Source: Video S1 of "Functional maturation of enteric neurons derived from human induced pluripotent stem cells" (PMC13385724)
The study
The authors turn human induced pluripotent stem cells into enteric nervous system (gut neuron and glia) cultures with a stepwise growth-factor and small-molecule protocol, and examine them by immunostaining, gene expression and live calcium imaging at several ages.

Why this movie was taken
It belongs to the calcium imaging with high K+ (75 mM), used to depolarise cells, here at day 22 of differentiation (label D22). Cells are loaded with the dye Fluo-4 AM (greyscale, brighter when intracellular calcium rises). The dye does not distinguish neurons from glia. The paper describes the cultures as clusters of round cell bodies with neurites extending from them. Single panel, widefield, 20x objective, 37°C, constant perfusion; 2 Hz for 1 min, clock in mm:ss at top left. High K+ is applied locally from 00:10 to 00:15 (label top right during application). Which of the two control cell lines (WAB-00033 or WAB-00263) is shown is not stated; no scale bar is given.

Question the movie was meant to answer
Does the calcium signal change in these cells around the high K+ application, and if so in which cells, when and for how long?

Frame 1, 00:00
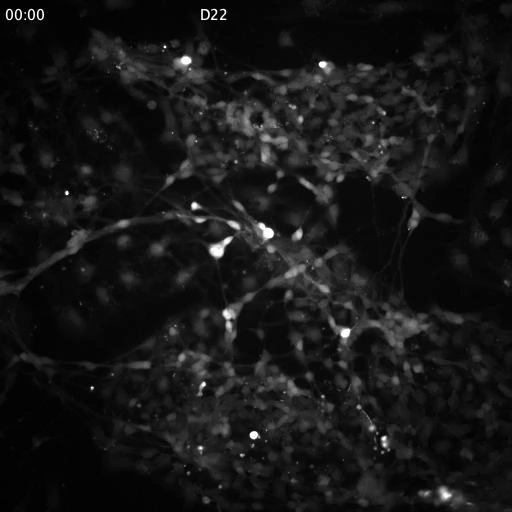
This is a young human enteric nervous system in a dish, 22 days into differentiation: dense sheets of small, packed cell bodies, joined by bundled and single neurites that cross the cell-poor gaps. Strings of cell bodies sit along the thicker bundles, an arrangement that could reflect cells migrating along neurites or simply adhering to them. Neurons, glia and less mature progenitors are probably mixed here, and Fluo-4 cannot separate them.

At rest, a neuron holds its membrane negative mainly through K+ leak and keeps cytosolic calcium low with pumps and exchangers. Raising outside K+ to 75 mM should move the K+ equilibrium potential to roughly -15 to -20 mV, depolarising cells directly, without needing synapses. Cells that already carry voltage-gated calcium channels should then admit calcium and brighten. Cells lacking them should stay dim, unless transmitter or ATP from neighbours reaches them. The test therefore probes excitability, not circuit wiring.

K+ has not yet been applied, and most cells in the sheets are dim, consistent with low resting calcium. A few somata along the central strands and some isolated round cells are already very bright. One frame cannot tell whether they are spontaneously active, heavily dye-loaded, or rounded and unhealthy with raised calcium; their behaviour over time will help decide.

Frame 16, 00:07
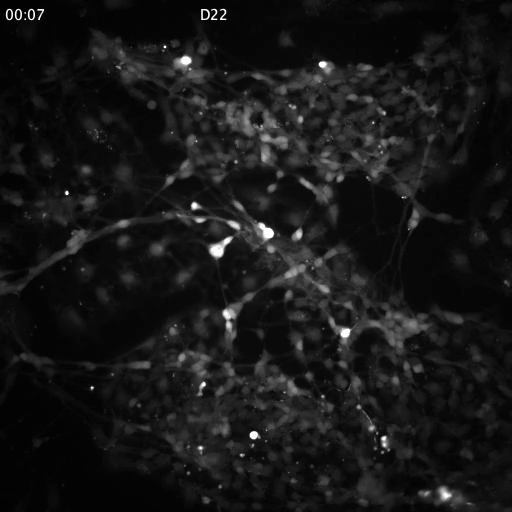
The culture stays at rest through these seven seconds: no soma or neurite visibly brightens or dims, and no calcium wave crosses the sheets or travels along the bundles. Influx and clearance are therefore roughly balanced in most cells, and the steady perfusion alone is not provoking a response. This gives a quiet baseline before the K+ arrives.

The very bright somata on the central strands and the isolated round cells hold their brightness throughout. That weakens the idea that they were caught mid-transient, and leaves heavy dye loading, a thicker rounded cell body, or chronically raised calcium in unhealthy cells. The brightest look close to saturation, so they could hide small fluctuations and may report a further rise poorly.

The silence does not show that the cells are inexcitable. Seven seconds could miss infrequent firing, and single action potentials may admit too little calcium to see by eye at 2 Hz.

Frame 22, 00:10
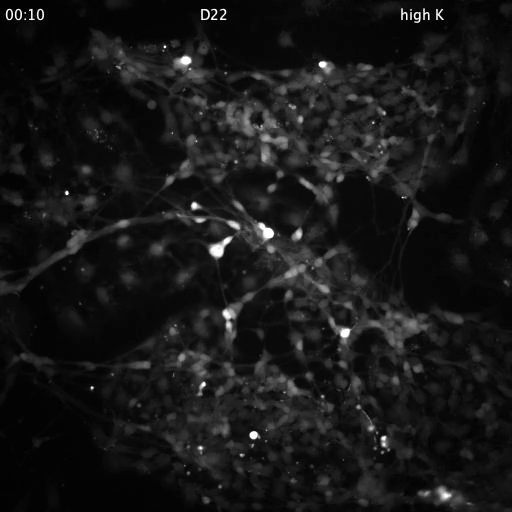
The culture has not yet answered the high K+: the application has been marked for only about a second, and no soma or neurite has brightened beyond its resting level. The packed sheets, the cells strung along the central bundles and the already bright cells all look as they did at rest.

This does not yet count as a failure to respond. Once the K+ around a cell rises, depolarisation, channel opening and Fluo-4 binding should follow well within one half-second frame in a cell with voltage-gated calcium channels. The likelier delay is delivery, since the solution must leave the applicator, cross the perfusion stream and diffuse between tightly packed cells. Channels too sparse to raise calcium quickly remain possible.

If delivery sets the delay, cells reached first should brighten first, so an ordered spread across the field could reflect the K+ front as easily as signalling between cells.

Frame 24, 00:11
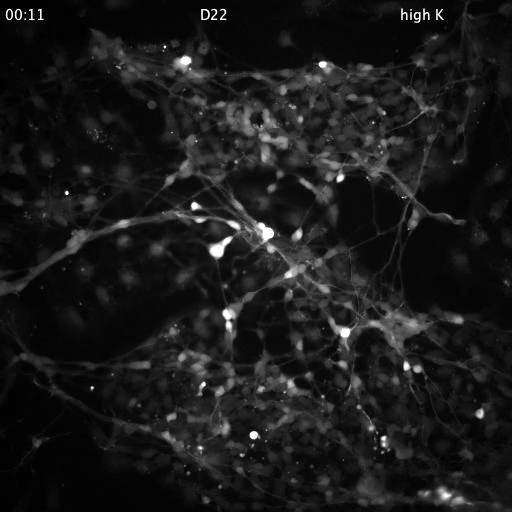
The culture now answers the high K+: within about one second calcium rises in neurites and, almost in step with them, in many scattered cell bodies. The first strong responders are neurites at one edge of the upper sheet and a few small somata on the same side of the lower sheet, which more than double their signal in one half-second frame. Half a second later fine processes brighten across the gaps and along the bundle bordering the far side of the lower sheet, and roughly a hundred compact bodies have begun to rise, still a minority of the packed cells.

This is what calcium entry through voltage-gated channels would look like, so some day-22 cells are probably already excitable, and their processes suggest neurons. Neurites run only slightly ahead of somata. Thin processes have much membrane for little volume, and in cultured hippocampal neurons depolarisation raises calcium faster in dendrites than elsewhere in the cell [PMC9795003].

The one-sided start supports an arriving K+ front, though action potentials running ahead along axons could help carry the response across. Most packed somata remain dim: they may be immature, glial, or not yet reached. Of the cells already bright at rest, several on the central strands rise further, so they are live and excitable; the very brightest sit at the recording's ceiling and cannot show a rise.

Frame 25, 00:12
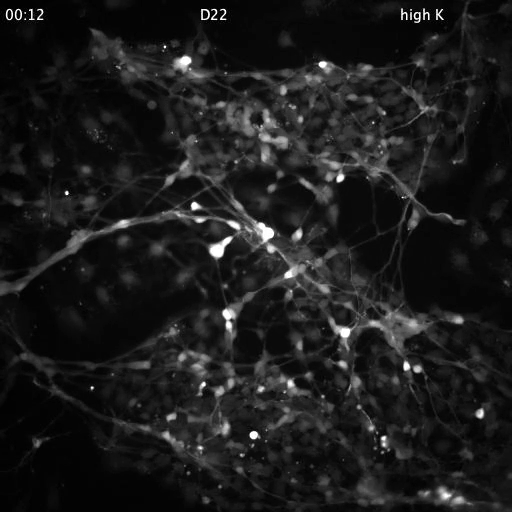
The calcium response grows quickly while K+ is still being applied, in cell bodies as well as neurites. The long curved bundle on the side away from the first responders roughly doubles its rise above rest in half a second, and a thin process appears beside the upper sheet where almost nothing was visible. On the first-responding side, neurites are still gaining, by about a third. Dozens of small somata brighten with them, clearly in the lower sheet and along the bundles.

A lag of well under a second from one side of the field to the other fits a moving K+ front, each stretch of membrane depolarising as the solution arrives. Axonal action potentials would normally cross this field within one frame, so they probably do not set this pace, though they could contribute to it.

Most packed somata still barely change, including those beside responding processes and responding somata. Late arrival is becoming a weaker explanation for them, leaving few calcium channels, glial or progenitor identity, or slow K+ access deep in the sheets. No responding process shows recovery.

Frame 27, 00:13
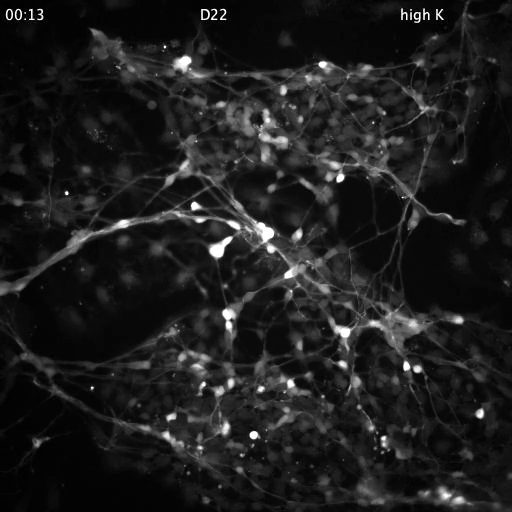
The calcium response is still building everywhere it has begun, fastest on the side away from the first responders. Over this second the long curved bundle gains markedly along its length, the fine processes fanning between it and the upper sheet stand out clearly, and a thin isolated process beyond them becomes easier to see. The larger gain on the late side further supports a K+ front depolarising membrane as it arrives.

Cell bodies are rising alongside the neurites: one pressed against a very bright soma at the upper sheet's edge brightens strongly, and so do many scattered somata in both sheets and along the bundles. Somata therefore admit calcium too, only slightly behind the thin processes. Most of the packed cells around them remain nearly unchanged, so the response separates neighbours that should meet similar K+.

The early-responding neurites have not levelled off either; they gain about another third. With K+ still present, entry continues to outrun removal, probably through calcium channels that inactivate slowly, although calcium released from internal stores could add to it and Fluo-4 cannot show the share.

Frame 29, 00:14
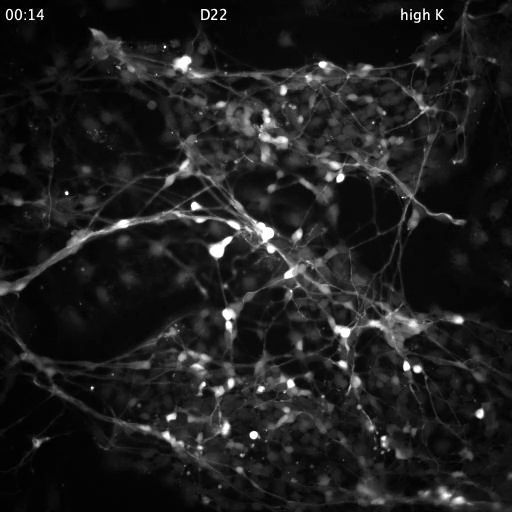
The calcium response is still climbing while K+ is applied, but more slowly. Over this second neurites and responding somata each add about a fifth to their rise, roughly half the pace of the previous second, and the long curved bundle and its fan of fine processes gain along with them. The late side is still catching up a little, and few new cells join in, so the K+ front has probably reached most of the field.

A slowing rise means calcium removal is catching up with entry. In other neurons under steady depolarisation, inactivation trims the channel current while pumps, exchangers and mitochondria take up calcium, and something similar probably operates here. More of the brightest somata now reach the recording's ceiling, which hides any further rise in them, but the dimmer processes are free of that limit and slow as well.

Most packed somata still show no clear rise although many of their neighbours respond strongly, which makes a merely slow response unconvincing. Few calcium channels, or glial or progenitor identity, now look likelier, though poor K+ access deep in the sheets is not excluded.

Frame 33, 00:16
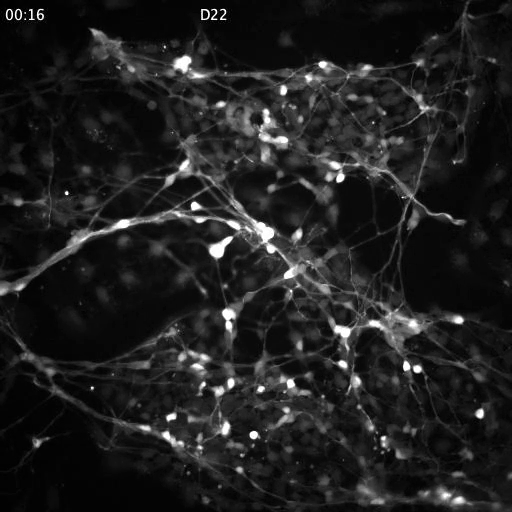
The culture carries its calcium rise past the end of the high-K+ application and reaches its peak at about 00:16, a second after the label goes off at 00:15. Responding somata and the long curved bundle gain nearly another fifth over these two seconds and the thin neurites somewhat less. The last half second adds almost nothing, so entry and removal are now in balance.

This overshoot does not require continued firing. K+ probably lingers in the bath and between cells, just as it took about a second to act on arrival, so membranes may still be depolarised and calcium channels partly open. Even after repolarisation closes the channels, pumps, exchangers and mitochondria typically need seconds to clear a calcium load, and Fluo-4 itself buffers calcium and slows the fall.

Recovery could help separate these: dimming that starts on the first-exposed side would point to washout, whereas thin neurites dimming before somata would point to local clearance.

At this peak strongly lit somata stand among nearly unchanged neighbours in both sheets. Most packed cells have passed the whole application without a clear rise.

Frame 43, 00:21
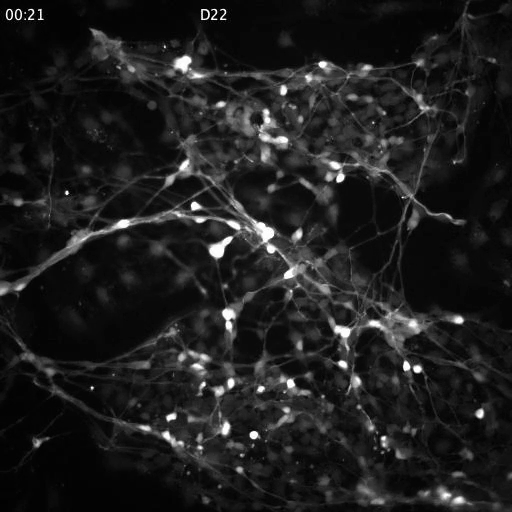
The culture has turned to recovery. After about a second or two near the peak, calcium falls in every responding structure: over these five seconds the thin neurites lose nearly a fifth of their rise, and the long curved bundle and the responding somata lose about a sixth. The thick bundle only looks steadier because it started brighter.

Removal now exceeds entry, probably because K+ is washing out, membranes are repolarising and calcium channels are closing, while pumps and exchangers work through the load. Photobleaching is a weak alternative, since cells that did not respond keep almost the same signal while the responders fade.

Thin neurites on the first-exposed side crested about half a second before those on the far side, the same order in which they rose, which gives modest support to washout following the K+ front. Somata show no such offset, and after the crest both sides fall at nearly the same pace. Thin neurites are only slightly ahead of somata so far, as their high surface-to-volume ratio would favour. Somata at the recording's ceiling cannot enter this comparison, and most packed somata, having barely risen, have little to recover from.

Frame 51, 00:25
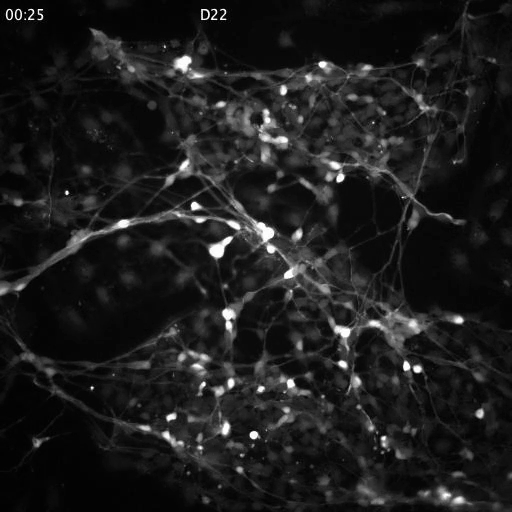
The culture keeps recovering, steadily and without interruption, yet about ten seconds after the K+ label went off it still holds most of its calcium load. Thin neurites have fallen to about two thirds of their peak rise, on the early-responding and late-responding sides alike. Responding somata and the long curved bundle keep nearly three quarters. Recovery is therefore general, with thin processes a little ahead.

The matching pace on both sides suggests that local removal, more than the order of washout, now sets the rate. With perfusion running, lingering K+ should matter less with time, although it could persist within bundles and sheets. A slow tail could also come from mitochondria returning calcium they took up during the load, as in other neurons, while pumps and exchangers export it; this movie cannot separate these.

No soma or neurite flares again, so there is no visible rebound activity or self-sustained network firing. Most packed somata remain unchanged.

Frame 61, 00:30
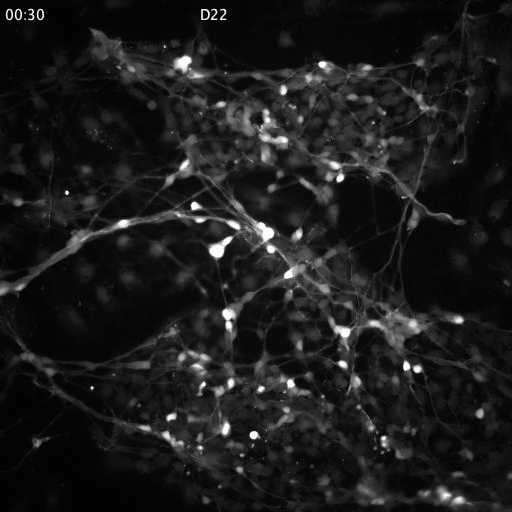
The culture continues its recovery with no sudden drop, and its thin neurites are now down to about half of their peak rise. The fine processes fanning from the long curved bundle, the isolated thin process beyond them and the neurites crossing the early-responding gap all fade further. The long curved bundle and the responding somata follow a few seconds behind, keeping a little over half, and the bundle stays well lit mainly because it rose from a brighter resting level.

The rise took about five seconds, whereas the fall is only half done about fifteen seconds after the label went off. Such asymmetry is expected when open channels let calcium in down a steep gradient and pumps and exchangers must remove it against that gradient. Fluo-4 binds calcium tightly, so modest residual calcium can keep the signal raised and make the tail look longer. Bleaching contributes little, because unresponsive cells hardly fade.

No clear late responder or renewed flare appears, and most packed somata stay unchanged. This further weakens delayed K+ access as the reason for their silence, but does not reveal whether they are glia, progenitors or immature neurons.

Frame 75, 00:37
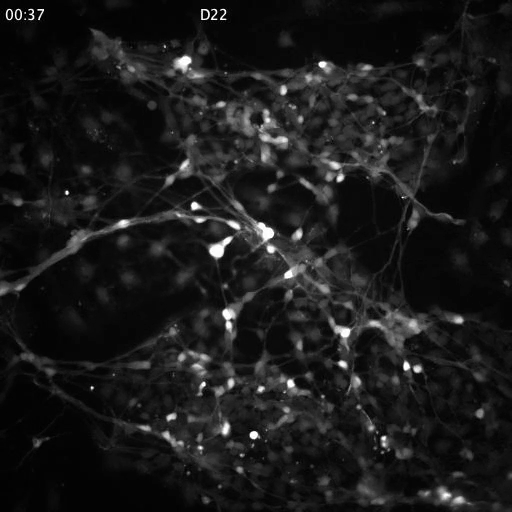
Most of the culture is still recovering, more gently, while a single cell does the opposite. Over these seven seconds thin neurites fall to about a third of their peak rise and the responding somata and long curved bundle to about two fifths. Export typically slows as calcium nears its resting level because pumps and exchangers have less to work on, so a shallow tail is expected. Responding cells keep moving back toward rest, so the high K+ probably did not leave them with runaway calcium entry or a failure of extrusion.

The exception lies in the lower sheet on the first-responding side, touching a cell that responded at once and beside a string of very bright round bodies. It brightened only modestly with the K+, then begins to climb slowly from about 00:31 while its neighbour fades. A rise over many seconds is far too slow for an action potential. Calcium released from internal stores, a transmitter or ATP signal from neighbours, or failing calcium control in a stressed cell could each cause it.

The very bright somata stay bright throughout. Because they retain Fluo-4, their membranes are probably largely intact, which argues against ruptured cells but not against stressed cells with chronically high calcium. Most packed somata remain unchanged.

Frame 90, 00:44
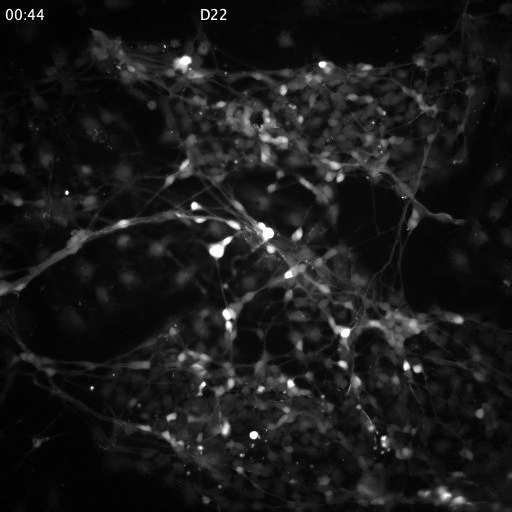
The culture is well into a shallow recovery, about 29 seconds after the K+ label went off, with roughly three tenths of the peak rise left in thin neurites, somata and the long curved bundle alike. The isolated thin process beyond the upper sheet has almost sunk back into the background. The thick bundle still looks lit because it was brighter at rest and rose more, since its many packed neurites add their signal together; it does not clear calcium noticeably more slowly than the responding somata.

Moderately bright, unsaturated somata in the upper sheet that never responded barely change while these structures fade. Bleaching should dim both by a similar proportion, so most of the decline is probably real calcium removal by pumps and exchangers, confined to the structures that took calcium up.

The single late cell in the lower sheet keeps climbing, its signal now more than twice its level before K+, while the cell touching it goes on fading. Its calcium is therefore handled on its own, with no sign of spread to neighbours. No other strong renewed rise stands out and most packed somata remain silent, so the late period shows no network activity following the depolarisation.

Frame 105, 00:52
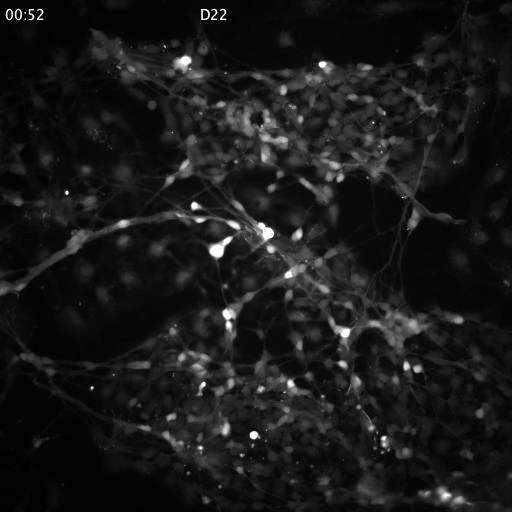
Most of the culture is drifting the last stretch toward rest. Over these eight seconds the responding neurites and somata go from about three tenths to a little under a quarter of their peak rise: the fine processes fanning from the long curved bundle and those bordering the lower sheet fade slightly, as does the bundle. Calcium removal now only just exceeds entry, as expected when pumps and exchangers bring calcium close to its resting level.

A few very bright somata on the central strands also dim visibly. These rose with the K+ until they reached the recording's ceiling, so their true peaks were hidden, and they now drop below it. Their fall is best read as late calcium clearance, since unresponsive bright cells hold steady over the same time.

The late cell in the lower sheet reaches its crest at about 00:48 and begins to fall, so its slow calcium rise is a transient of tens of seconds and not a permanent loss of control. Most packed somata stay unchanged about 37 seconds after the K+ label went off, and no synchronous activity appears, although single action potentials could still go unseen.

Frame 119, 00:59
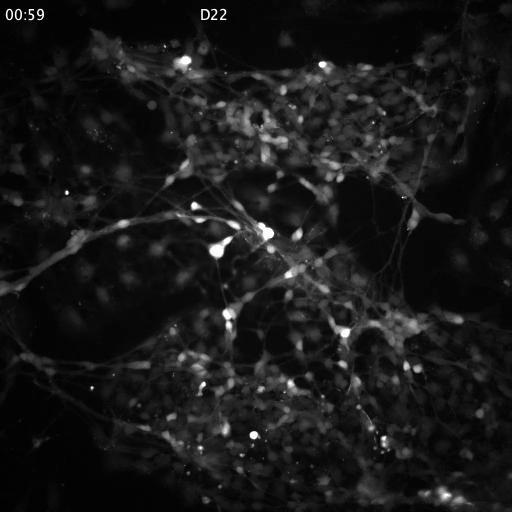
The culture has nearly settled: over these last seven seconds responding somata and neurites lose only a trace more, and about a fifth of their peak rise remains. Calcium entry and removal are again nearly balanced, about 44 seconds after the K+ label went off. The late cell in the lower sheet is also coming down, and no network activity is visible.

Across the minute, the high K+ raised calcium in neurites and in roughly a hundred scattered cell bodies, starting within about a second and a half of its marked onset. The rise crossed the field in under a second, peaked at about 00:16 just after the application, fell by half in about 14 seconds in thin neurites and 17 in somata, and then tailed off. Most packed somata never clearly responded. Some day-22 cells, probably neurons, therefore appear able to turn depolarisation into calcium entry, but visible excitability is uneven.

The movie contains no channel block or control application of normal solution, so voltage-gated entry remains an inference, and a mechanical contribution from the local flow is not excluded. The silent cells' identity also stays open.

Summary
At rest, cells keep cytosolic calcium low. High K+ depolarises them directly, and cells carrying voltage-gated calcium channels should then admit calcium. This day-22 culture was quiet until 00:10. At about 00:11 calcium rose, first on one side, in neurites and almost in step in scattered somata, then across the field in under a second, probably as the K+ front arrived.

The rise slowed but did not stop while K+ was applied, and peaked at about 00:16, a second after the label went off. Roughly a hundred compact bodies brightened in both sheets and along the bundles, including several already bright at rest, although most packed cell bodies changed little.

Calcium then fell everywhere it had risen, presumably through K+ washout and removal by pumps and exchangers. Thin neurites lost half their rise in about 14 seconds, somata in about 17. By 00:59 about a fifth remained. Unresponsive cells hardly faded, so bleaching explains little of this. One cell rose slowly from about 00:31 and peaked near 00:48; no network activity followed.

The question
Yes: calcium rises around the high K+ application, in neurites and a scattered minority of somata. It begins about one second after the label appears, peaks at 00:16 just after the label ends, and declines over tens of seconds, incompletely by 00:59. Comparing 00:00, 00:12 and 00:16 shows the rise; 00:37 and 00:59 show recovery.

The movie answers clearly whether and when calcium changes, but only partly in which cells and for how long. Processes suggest that many responders are neurons, but Fluo-4 cannot identify them, saturated somata are uninformative, and recording stops before full recovery. Without a vehicle or channel-block control, voltage-gated entry remains inferred.

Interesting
1. Strongly responding somata lie among nearly silent neighbours in the lower sheet (00:16). Local differences in maturity or cell type could explain this better than K+ access. The pattern is clear, the cause uncertain. Staining the same field afterwards for HuC/D, SOX10 and S100B, and repeating with calcium-channel blockers, would test it.

2. Thin neurites rise slightly ahead of responding somata and recover a few seconds sooner (00:30, 00:37), although both keep a similar fraction at 00:59. Thin processes may exchange calcium faster because of their high surface-to-volume ratio, or somata may release mitochondrial calcium. I am confident in the difference, which is modest, and not in its cause. Longer ratiometric recordings, with and without mitochondrial uptake blocked, would test it.

3. One lower-sheet cell responds only modestly to K+, then climbs slowly from about 00:31 to a crest near 00:48 and falls, while the cell touching it fades throughout. Store release, a signal from neighbours or transient stress could cause it. I am confident in the event, not its cause. Repeating with stores emptied or purinergic receptors blocked, then staining the cell, would test it.

4. A small cell with radiating processes, apparently isolated beyond the lower sheet, brightens by 00:12 and fades by 00:59. It may respond independently of the dense network, though unseen contacts or diffusing transmitter are possible. I am confident in the response, not its independence. Testing it would need high K+ with tetrodotoxin and transmitter-receptor blockers, followed by identity staining.

